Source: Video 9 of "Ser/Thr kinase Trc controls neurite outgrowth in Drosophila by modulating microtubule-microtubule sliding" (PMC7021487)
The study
The authors use Drosophila S2 cells, cultured neurons and larvae to ask how microtubule sliding (transport of microtubules along each other) is regulated in non-dividing cells, and test what the kinesin-6 Pavarotti (Pav) and the kinase Tricornered (Trc) do in it.

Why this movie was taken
It compares single and double knockdowns in neurons dissociated from third-instar larval brains, imaged about 1 h after plating. Four panels, left to right as labelled: Ctrl, Pav RNAi, Trc RNAi, Pav + Trc RNAi. Tubulin carries the photoconvertible tag tdMaple3, expressed with the motor-neuron driver D42-Gal4. Violet light converts tubulin in one restricted region of each cell; the red signal should be this converted population, followed over time. Spinning-disk confocal. The caption gives 2 frames per minute; the printed clock runs from 0 to 10 min. Scale bar 10 µm. The caption text mentions Fry, apparently copied from another video; the panel labels are followed here.

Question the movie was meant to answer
How does the photoconverted microtubule signal redistribute over time in each of the four conditions, and do the conditions differ?

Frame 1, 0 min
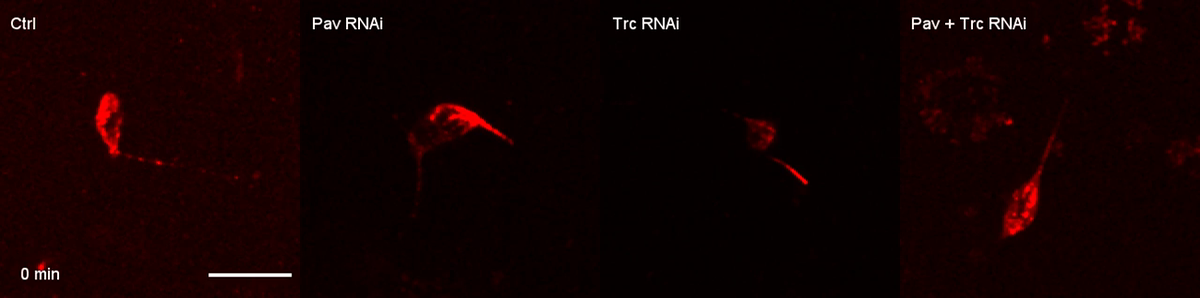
These are motor neurons freshly dissociated from larval brains, regrowing processes about an hour after plating. In young fly neurons, other work shows that kinesin-1 slides antiparallel microtubules along one another, in both directions along a nascent axon, and that the moving polymers push on the membrane and help start neurites (PMC4739764). Sliding then declines as the neuron matures. Pavarotti, a kinesin-6 best known for crosslinking antiparallel microtubules in the dividing cell's midzone, is proposed to act as a brake on this sliding (PMC4838857), and Trc kinase is a candidate regulator of that brake. Converting tdMaple3-tubulin in one region marks a set of microtubules, so movement of marked polymer out of that region would report sliding. Converted free dimers can also diffuse and be reincorporated, giving a more diffuse spread.

At time zero, marked tubulin is already unevenly placed. The control neuron holds most of it in the soma, with a faint, beaded process. In the Pav RNAi neuron, bright bundles fan through one side of the soma and converge into a short neurite, while a second neurite is dim. The Trc RNAi neuron carries its most intense mark in a short neurite segment, with a weaker mark across the soma and a trace in a process at the opposite pole. The double-knockdown neuron is marked mainly in the soma, tapering into one process. Because these starting patterns differ, each cell must be judged against itself; no movement can be inferred yet.

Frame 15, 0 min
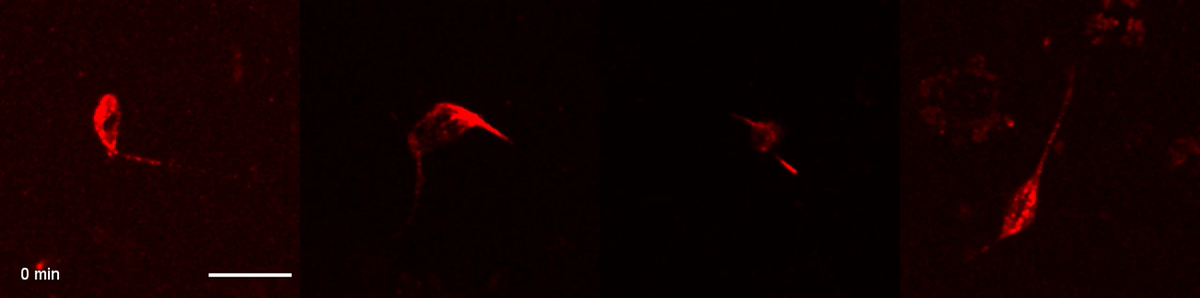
Marked tubulin shows up in new places over the first half-minute, most clearly in the two neurons that lack Trc. In the double-knockdown neuron, marked signal now reaches about 4 µm further along the main process, which is beaded, and a faint second process shows at the opposite pole of the soma. Sliding microtubules could be entering the process, but free converted dimers can diffuse several micrometres or more in this time, and a process tilting into focus would look similar.

In the Trc RNAi neuron, the bright neurite segment shortens and its outer end sits almost 2 µm closer to the soma, while the thin process on the far side brightens. The bundle could have been pulled inward or the neurite retracted, but a change of tilt would do the same. The Pav RNAi neuron keeps its fanned bundles, and its still dim second neurite carries over half as much mark again. The control neuron loses its faint distal signal, keeping only the proximal stretch. These shifts came in one step, so they need confirming over later minutes.

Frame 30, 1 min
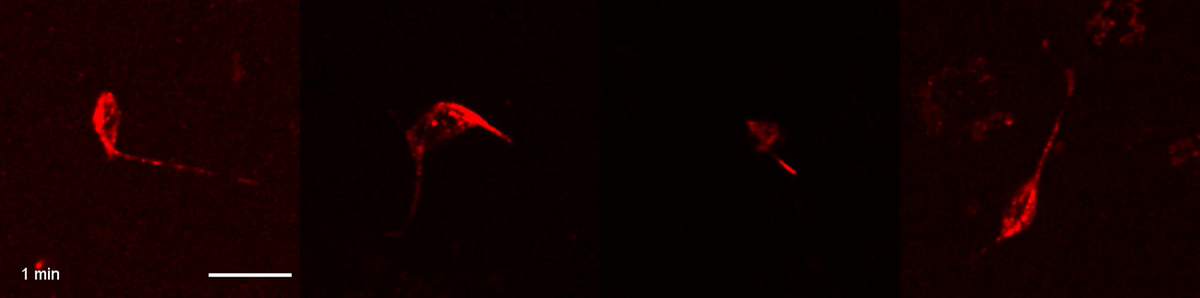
The control neuron now shows the largest change: marked tubulin reaches about 17 µm along its neurite, roughly 10 µm further than before, as short streaks separated by gaps. Free dimers would give a smooth gradient, so the streaks suggest polymer, possibly carried outward by sliding. But faint beads lay out to about 17 µm at the start, and it all appeared in one step, so the existing distal neurite may have come back into focus.

The Pav RNAi neuron keeps its main bundle anchored at the base of the short neurite, while the soma looks more punctate and the second neurite brightens out to a hooked tip. That neurite holds about 2.5 times the mark it had at the start, after two rises in a row. This fits polymer or dimers entering it, though refocusing is not excluded. In the double knockdown, signal strengthens near the process end without clear further advance.

The Trc RNAi neuron's bright segment holds its position and its opposite process largely disappears, by retraction or defocus. Inward pulling of the segment, and stronger movement with Trc loss, therefore lack support.

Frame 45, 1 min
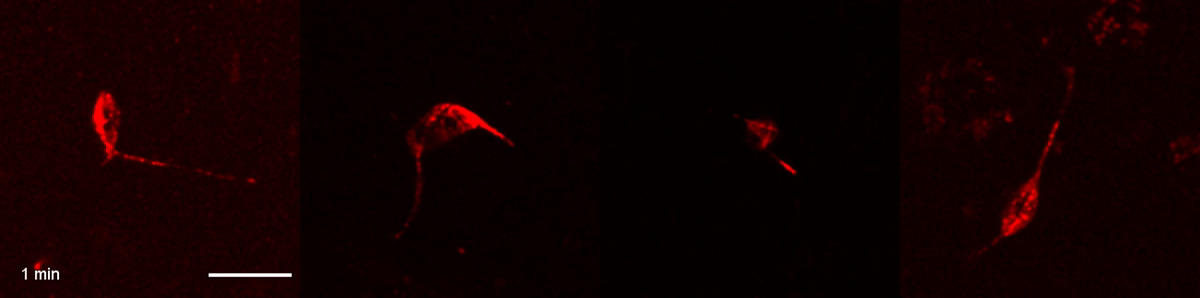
The four neurons redistribute marked tubulin within processes they already have, and none clearly extends its reach. The control neurite stays lit to about the same distance, so its distal signal is not a one-frame flash. Streaks now partly fill the former gap and a bright spot sits at the end. Short polymers shifting along the shaft could do this, but no single streak can be followed, so sliding remains unproven.

The double-knockdown neuron concentrates signal in a mid-neurite stretch with a sharp outer end, while the far tip dims and the opposite process brightens. Polymer moving into that stretch is possible; a small tilt or focus change would also fit. The Pav RNAi neuron's second neurite is more continuous towards its tip, while its main bundle stays anchored.

The Trc RNAi neuron's bright segment barely moves, and its opposite process reappears faintly, so its earlier loss was probably defocus, not retraction. No difference between conditions is established yet.

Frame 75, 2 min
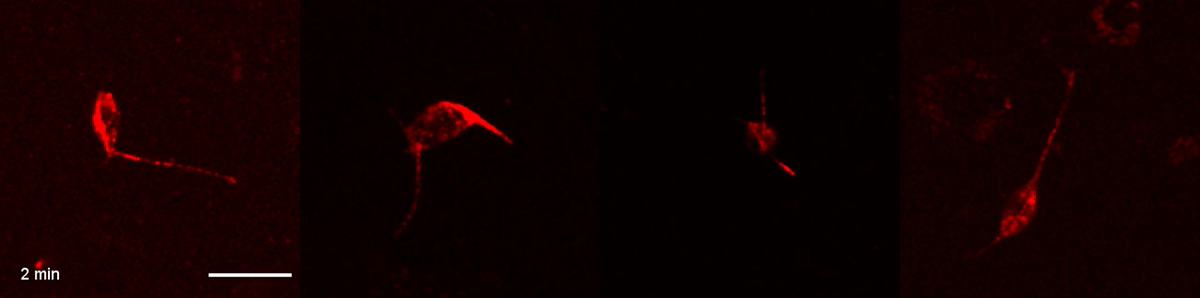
The double-knockdown neuron spreads marked tubulin more evenly along its main process: the bright mid-neurite stretch loses its sharp outer end, and a beaded line now runs through the dim gap to a tip that has not advanced. Polymer sliding outward within the shaft could do this, but levelling of the neurite into focus fits equally well, and the soma dims at the same time.

The control neurite's bright end now lies about 2 µm nearer the soma, after its distal part first dimmed, while the streaks at about 5 and 8 µm along the shaft stay where they were. That points to the end of the neurite retracting, or bending out of the focal plane, rather than the whole shaft slackening.

The Trc RNAi neuron suddenly shows a beaded process about 6 µm long, while the one at a nearby angle fades to a trace. A loosely attached neurite swinging into focus is more likely than growth that fast. Its bright segment stays put, as does the Pav RNAi neuron's main bundle. No condition yet shows consistent net transport along a neurite.

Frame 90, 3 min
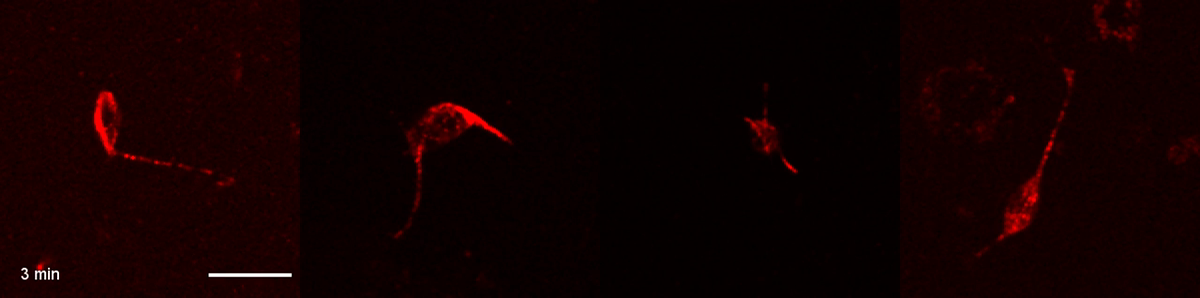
The neurons rearrange marked tubulin within existing processes, still without clear net outward transport. The double-knockdown neuron brightens along its proximal main process, in the short opposite process and across the soma. A simple shift of polymer from soma to neurite should not brighten the soma too, and the dark central area, probably the nucleus, partly fills in, so a change in focal plane is the likeliest cause. Neither tip has clearly advanced.

The control neurite breaks into separate beads and its end now looks forked or hooked. Short microtubules splaying or bending at the tip could do this, as could a growth cone changing shape.

The Pav RNAi neuron's second neurite brightens, most at its base, and its tip holds position. This fits polymer entering from the soma, though refocusing is not excluded. Its main bundle remains anchored.

The Trc RNAi neuron's bright segment curves, a short bright stub appears on the soma, and the beaded process dims and looks about 1.5 µm shorter, consistent with a loosely attached cell tilting.

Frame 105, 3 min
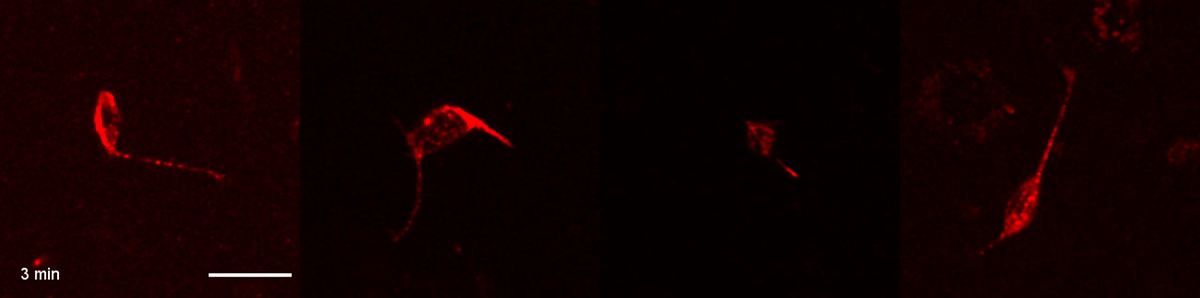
The neurons undo only part of what they did half a minute ago. The Pav RNAi neuron's second neurite dims by about a fifth, mainly at its base, so part of the last brightening was probably focus. It still holds over three times the mark it started with, so net entry of marked tubulin remains the better reading. Its soma gains a bright cortical spot, perhaps a microtubule cluster or a bundle seen end-on, while the main bundle stays anchored.

The Trc RNAi neuron loses both its beaded process and the stub on its soma. Its bright segment keeps its outer end in place but fades toward the soma. Marked polymer could have shifted outward, but an unmoved tip and the simultaneous loss of other processes favour tilting.

The control neurite is again a continuous line with a single compact end, so the fork did not persist. That end lies about 1.4 µm closer to the soma, and about 4 µm closer than at 2 min, while the inner shaft streaks keep their places: the distal neurite is retracting in successive steps. The double-knockdown neuron brightens in its soma and most of its main process, dimming slightly only toward the unmoved tip, so no mark is clearly transferred from one to the other.

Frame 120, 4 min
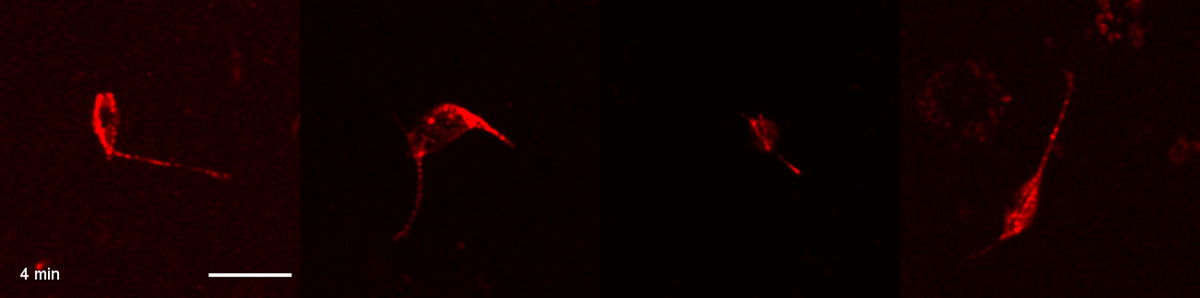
The neurons shift marked tubulin locally. The control neuron's neurite end moves back out by just under 1 µm. That recovers only about a fifth of the roughly 4 µm lost since 2 min, so the retraction has stopped but is far from undone. The far end of its soma opens into two bright arms around the dark centre, as expected if the focal plane now cuts the cortical microtubule array differently.

The Pav RNAi neuron keeps its main bundle anchored. Its soma interior dims while a compact spot brightens at the base of the second neurite, which is beaded but no longer, and whose total mark rises again to about four times its starting level. Marked tubulin gathering at the entrance and passing in would fit, although brightening at the base has already reversed once.

The Trc RNAi neuron shows a bright streak across its soma, roughly in line with its neurite, probably a microtubule bundle coming into focus because soma and neurite shift together. The double-knockdown neuron loses its flared tip signal, while its opposite process reaches about 1.5 µm further but only faintly. Growth there needs confirming.

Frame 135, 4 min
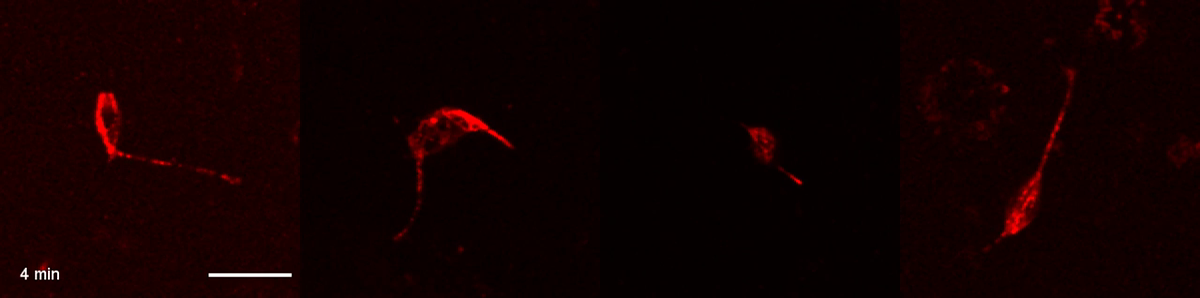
The neurons again redistribute marked tubulin within existing processes. The Trc RNAi soma and bright neurite segment shift together by just over 1 µm, but debris beside the cell shifts the same way, so this is field drift, and the segment is not sliding relative to the soma. The streak across its soma gives way to a mesh, supporting a bundle that tilted out of focus rather than one being transported.

The double-knockdown neuron regains its flared tip, and its main process looks more continuous, without advancing. Its opposite process now ends about 2 µm closer to the soma, so the growth suggested there is not confirmed.

The control neurite reaches about 1.3 µm further, with a brighter terminal streak, while its inner streaks stay within a few tenths of a micrometre. This second outward step suggests the distal neurite is re-extending, whether by polymer pushing into the tip or by a bent end straightening.

The Pav RNAi neuron shows a looser cortical mesh in its soma, and the spot at the second neurite's base fades as its proximal shaft brightens. That could be polymer moving in, but the tip and the main bundle's outer end stay put.

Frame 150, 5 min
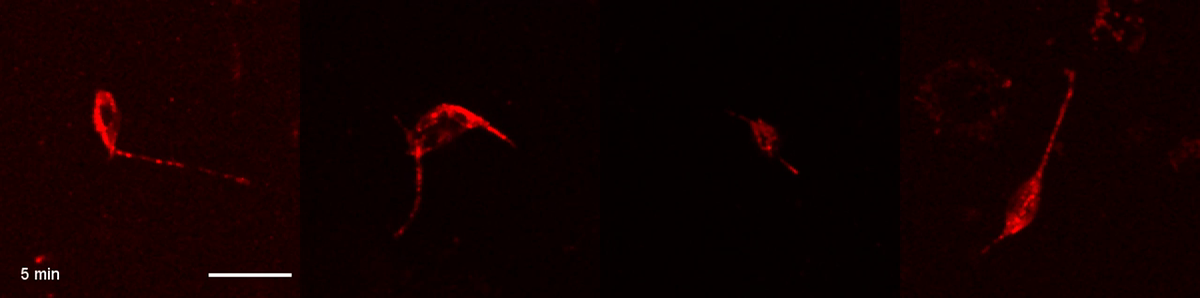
The control neuron now sends marked tubulin about 1.2 µm further along its neurite, the third outward step in a row, so the distal neurite has re-extended by over 3 µm since 3.5 min at roughly 2 µm per minute. The streaks along the shaft do not move out with it; those near 5, 8 and 11-12 µm stay within about 0.3 µm. Growth or sliding confined to the distal neurite would fit, as would a bent end straightening, whereas the whole microtubule array sliding would not. The total reach only returns to the roughly 17 µm seen at 1 min.

The Pav RNAi neuron brightens along its second neurite, most at the base, to about five times its starting mark, and shows a thin process, about 2 µm long, running to a spot already visible before, so it was probably revealed rather than newly grown. Its main bundle dims at the tip without shortening.

The Trc RNAi field drifts back. The bright segment fades by about a third and sits nearer the soma as its opposite process reappears, consistent with tilting or with loss of marked polymer. The double-knockdown neuron fills the outer part of its main process, about 8-11 µm out, and its opposite process becomes more continuous, but neither tip advances.

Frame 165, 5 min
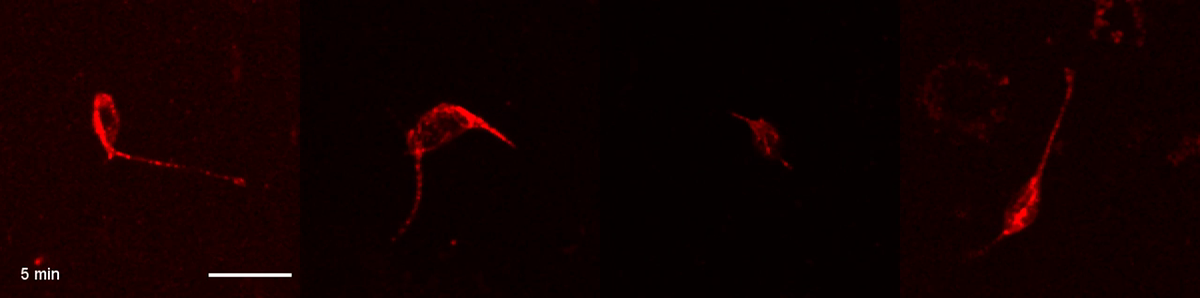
The control neuron pauses its re-extension. The neurite's bright end sits about half a micrometre closer to the soma, in a compact spot, while the shaft streaks hold their positions to within about 0.1 µm. Only the tip moves, so a slackening shaft is unlikely, and a tip that repeatedly extends or flexes is the simpler reading.

The Trc RNAi neuron changes most. Its formerly bright segment fades by another two fifths and ends about 1 µm nearer the soma, while the opposite process becomes clearly brighter. Polymer crossing the soma could produce this, but the distance is long for half a minute, and the opposite changes at the two poles suggest a cell rocking about its soma.

The Pav RNAi neuron loses its thin process from view and dims at its second neurite's tip, but the neurite as a whole keeps its raised mark, and the main bundle stays anchored. The double-knockdown neuron brightens slightly in its soma as both processes fade, without tip advance; probably a changed focal plane.

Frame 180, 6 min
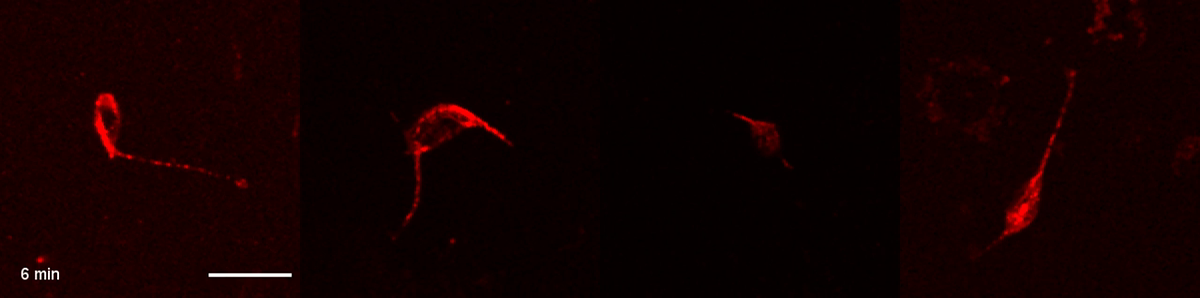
The neurons keep rearranging marked microtubules inside processes of nearly fixed length. In the control neurite, a new streak appears about 8.6 µm from the soma while some signal nearest the soma fades. The streaks already present at about 5, 6.5 and 7.6 µm stay put, as does the tip. A short polymer sliding outward into that place would fit, but no streak can be followed into it, so local refocusing remains possible. The marked array as a whole is not moving.

The Pav RNAi neuron's main bundle now forms a smoother arc along the soma edge into the short neurite, whose tip sits slightly closer. Its second neurite brightens distally without extending, as the soma interior dims; polymer entry or a tilt would fit both.

The Trc RNAi neuron's far process brightens again and now joins a bright soma edge, while its originally marked segment dims further. This second step the same way makes polymer redistribution somewhat more credible, but the soma also dims and changes outline, so rocking still explains it. The double-knockdown neuron loses its flared tip again, and its opposite process sharpens without advancing.

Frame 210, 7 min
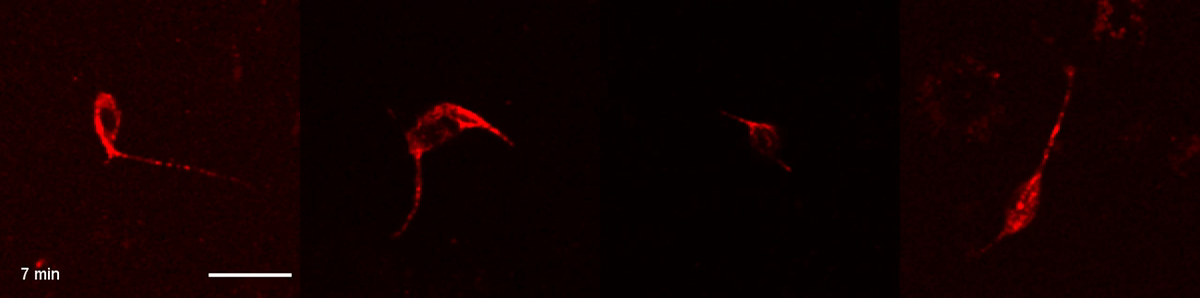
The double-knockdown neuron now gives its best candidate for microtubule sliding. A narrow gap opened where the main process leaves the soma, just inside a bright proximal stretch. That stretch then dimmed as a compact streak brightened about 5-6 µm out, while soma apex and tip held position. This emptying and filling suggests short polymers carried outward. However, the gain came in one half-minute step, and weaker signal already lay at that distance, so one bundle moving about 4 µm is not shown.

The control neurite briefly reached about 1 µm further, then its end faded. Its recently added streak stayed near 9 µm, and the older ones near 5, 6.5 and 11 µm stayed too, so that polymer persists in place. The Pav RNAi neuron's second neurite fills further toward its middle without extending and now holds over five times its starting mark, and its main bundle stays anchored.

The Trc RNAi neuron's originally marked segment brightens again, weakening my suggestion that polymer crossed the soma. Its far process reached further at 6.5 min but is now back within about 1 µm of its earlier length, by flexing or changing focus.

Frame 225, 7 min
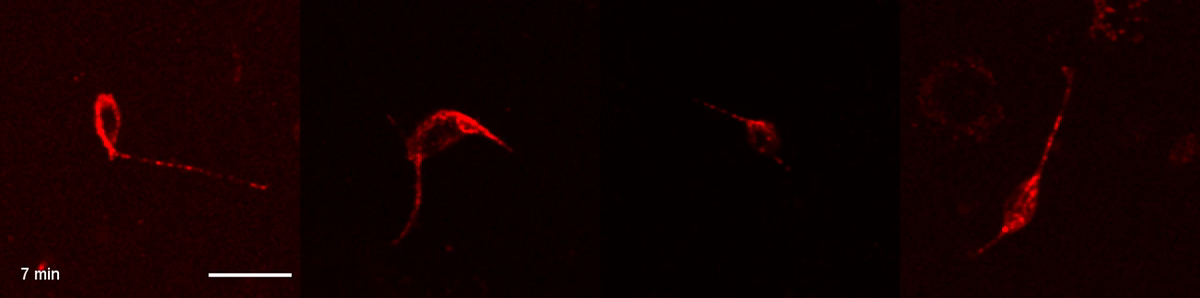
The Trc RNAi neuron now shows the largest change. Its far process reaches about 7 µm from the soma as a thin, beaded line, some 3 µm further in one step, while its originally marked segment breaks into fading beads without moving. Growth or polymer delivery that fast is unlikely. A similar 6 µm beaded process came and went earlier, so this is probably an existing neurite tilting into focus.

The double-knockdown neuron's compact streak dims and broadens, and its centre lies about 0.5 µm further out, near 6 µm. That small displacement fits slow sliding or a bundle spreading along the shaft, but is too slight to tell from a change of focus. Its opposite process brightens to a distinct tip without lengthening.

The control neurite regains a bright terminal streak about 19 µm out, the furthest so far and over 5 µm beyond its retracted position at 3.5 min. Its shaft streaks barely shift, so the re-extension belongs to the distal neurite and not to transport of the whole array.

The Pav RNAi neuron rearranges its main bundles into a tighter loop at the neurite base, while the second neurite neither fills nor extends further. Apparent whole-cell displacement there is field drift.

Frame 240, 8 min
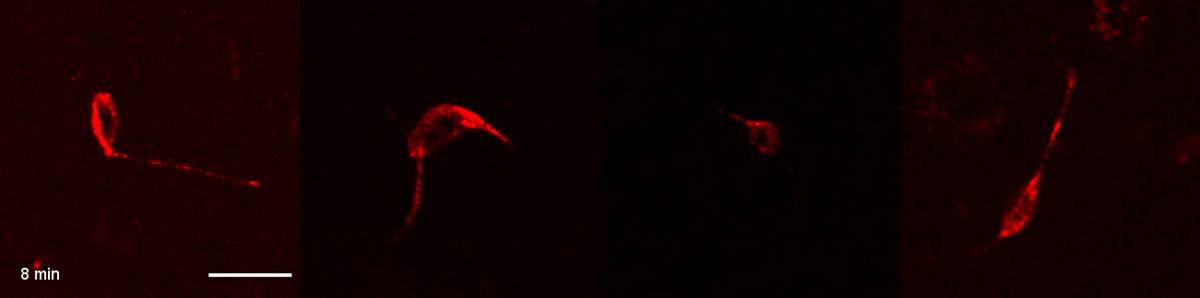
The neurons again redistribute marked tubulin without lengthening, and the Trc RNAi neuron undoes its last large change. Its far process now ends about 4 µm from the soma, some 3 µm less than before, and its originally marked segment fades to one faint spot. Because both poles lose signal together while the soma persists, tilting or defocus explains this better than polymer moving between them.

In the double knockdown, the compact streak sharpens and brightens about 6.4 µm out while the stretch nearer the soma loses over half its signal. The streak had not gone in the meantime, so marked polymer stays at this place while the shaft behind it empties. That could be polymer carried out to join a bundle there, or the proximal shaft leaving focus. Its opposite process dims.

The Pav RNAi neuron closes its bundle loop into a solid wedge at the neurite base, perhaps by bundles coming together or by rotation; both neurite tips hold position relative to the soma. Its second neurite turns more beaded and dims distally, but its total mark is about six times that at the start.

The control neurite ends well under 1 µm closer to the soma in a compact spot, with mid-shaft streaks nearly fixed, so only its tip has changed appreciably.

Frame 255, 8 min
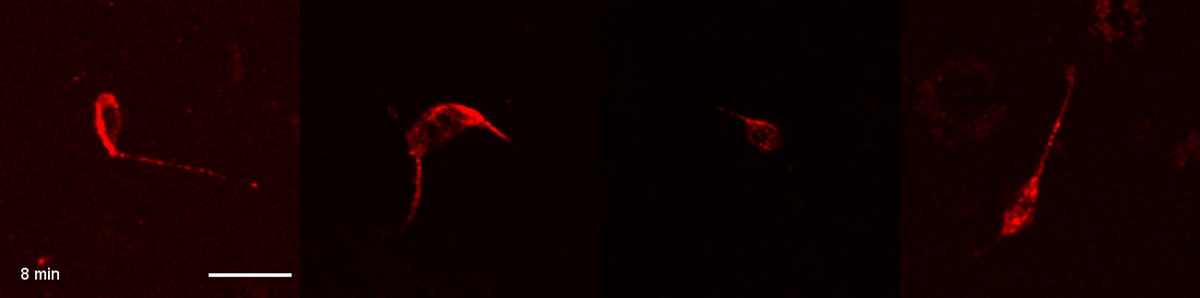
The neurons still shuffle marked tubulin inside processes of unchanged reach. In the control, whole-field drift carries the soma along; measured from the neurite base, streaks near 5, 9 and 11-12 µm stay put while a new one fills the gap at about 3.3 µm. Short polymers entering from the soma could do this, but so could a dim stretch coming into focus. The unmoved outer streaks argue against a train of microtubules sliding together. The tip ends just under 1 µm closer, flexing or retracting slightly.

The double-knockdown neuron keeps its streak at 6.4 µm, slightly dimmer, and regains a more even line back towards the soma as the tip dims. The streak has now stayed within half a micrometre of this place for a minute, so it behaves as a stationary bundle rather than cargo in transit.

The Trc RNAi neuron fills its soma's dark centre with mesh, as a cut nearer the cortex would show, while its far process holds its reach. The Pav RNAi neuron's second neurite looks smoother and again slightly brighter but no longer, and its main bundle stays anchored.

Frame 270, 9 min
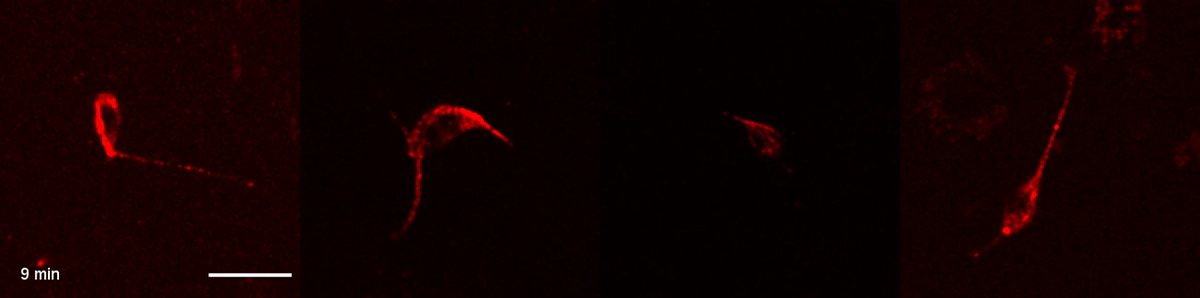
The double-knockdown neuron now concentrates marked tubulin at the soma pole where its opposite process leaves, while the soma interior dims around a dark centre. A bright spot about 1.6 µm further inside has gone, so a microtubule cluster may have moved to the pole. Signal already lay there, however, and a deeper optical section would also expose the dark centre. The opposite process gains a distinct terminal spot without lengthening. Along the main process, the streak shrinks to a bright bead still about 6 µm out as the proximal shaft evens out, which further supports a stationary bundle.

The control neuron's new streak near 3.3 µm dims by about two fifths but remains, so marked tubulin entering from the soma stays possible; its tip barely shifts.

The Pav RNAi neuron fills the hooked end of its second neurite, probably not new growth, and its main bundle stays anchored. The Trc RNAi soma and far process shift together by about 0.7 µm, while faint signal returns in the originally marked segment, again favouring cell movement over sliding.

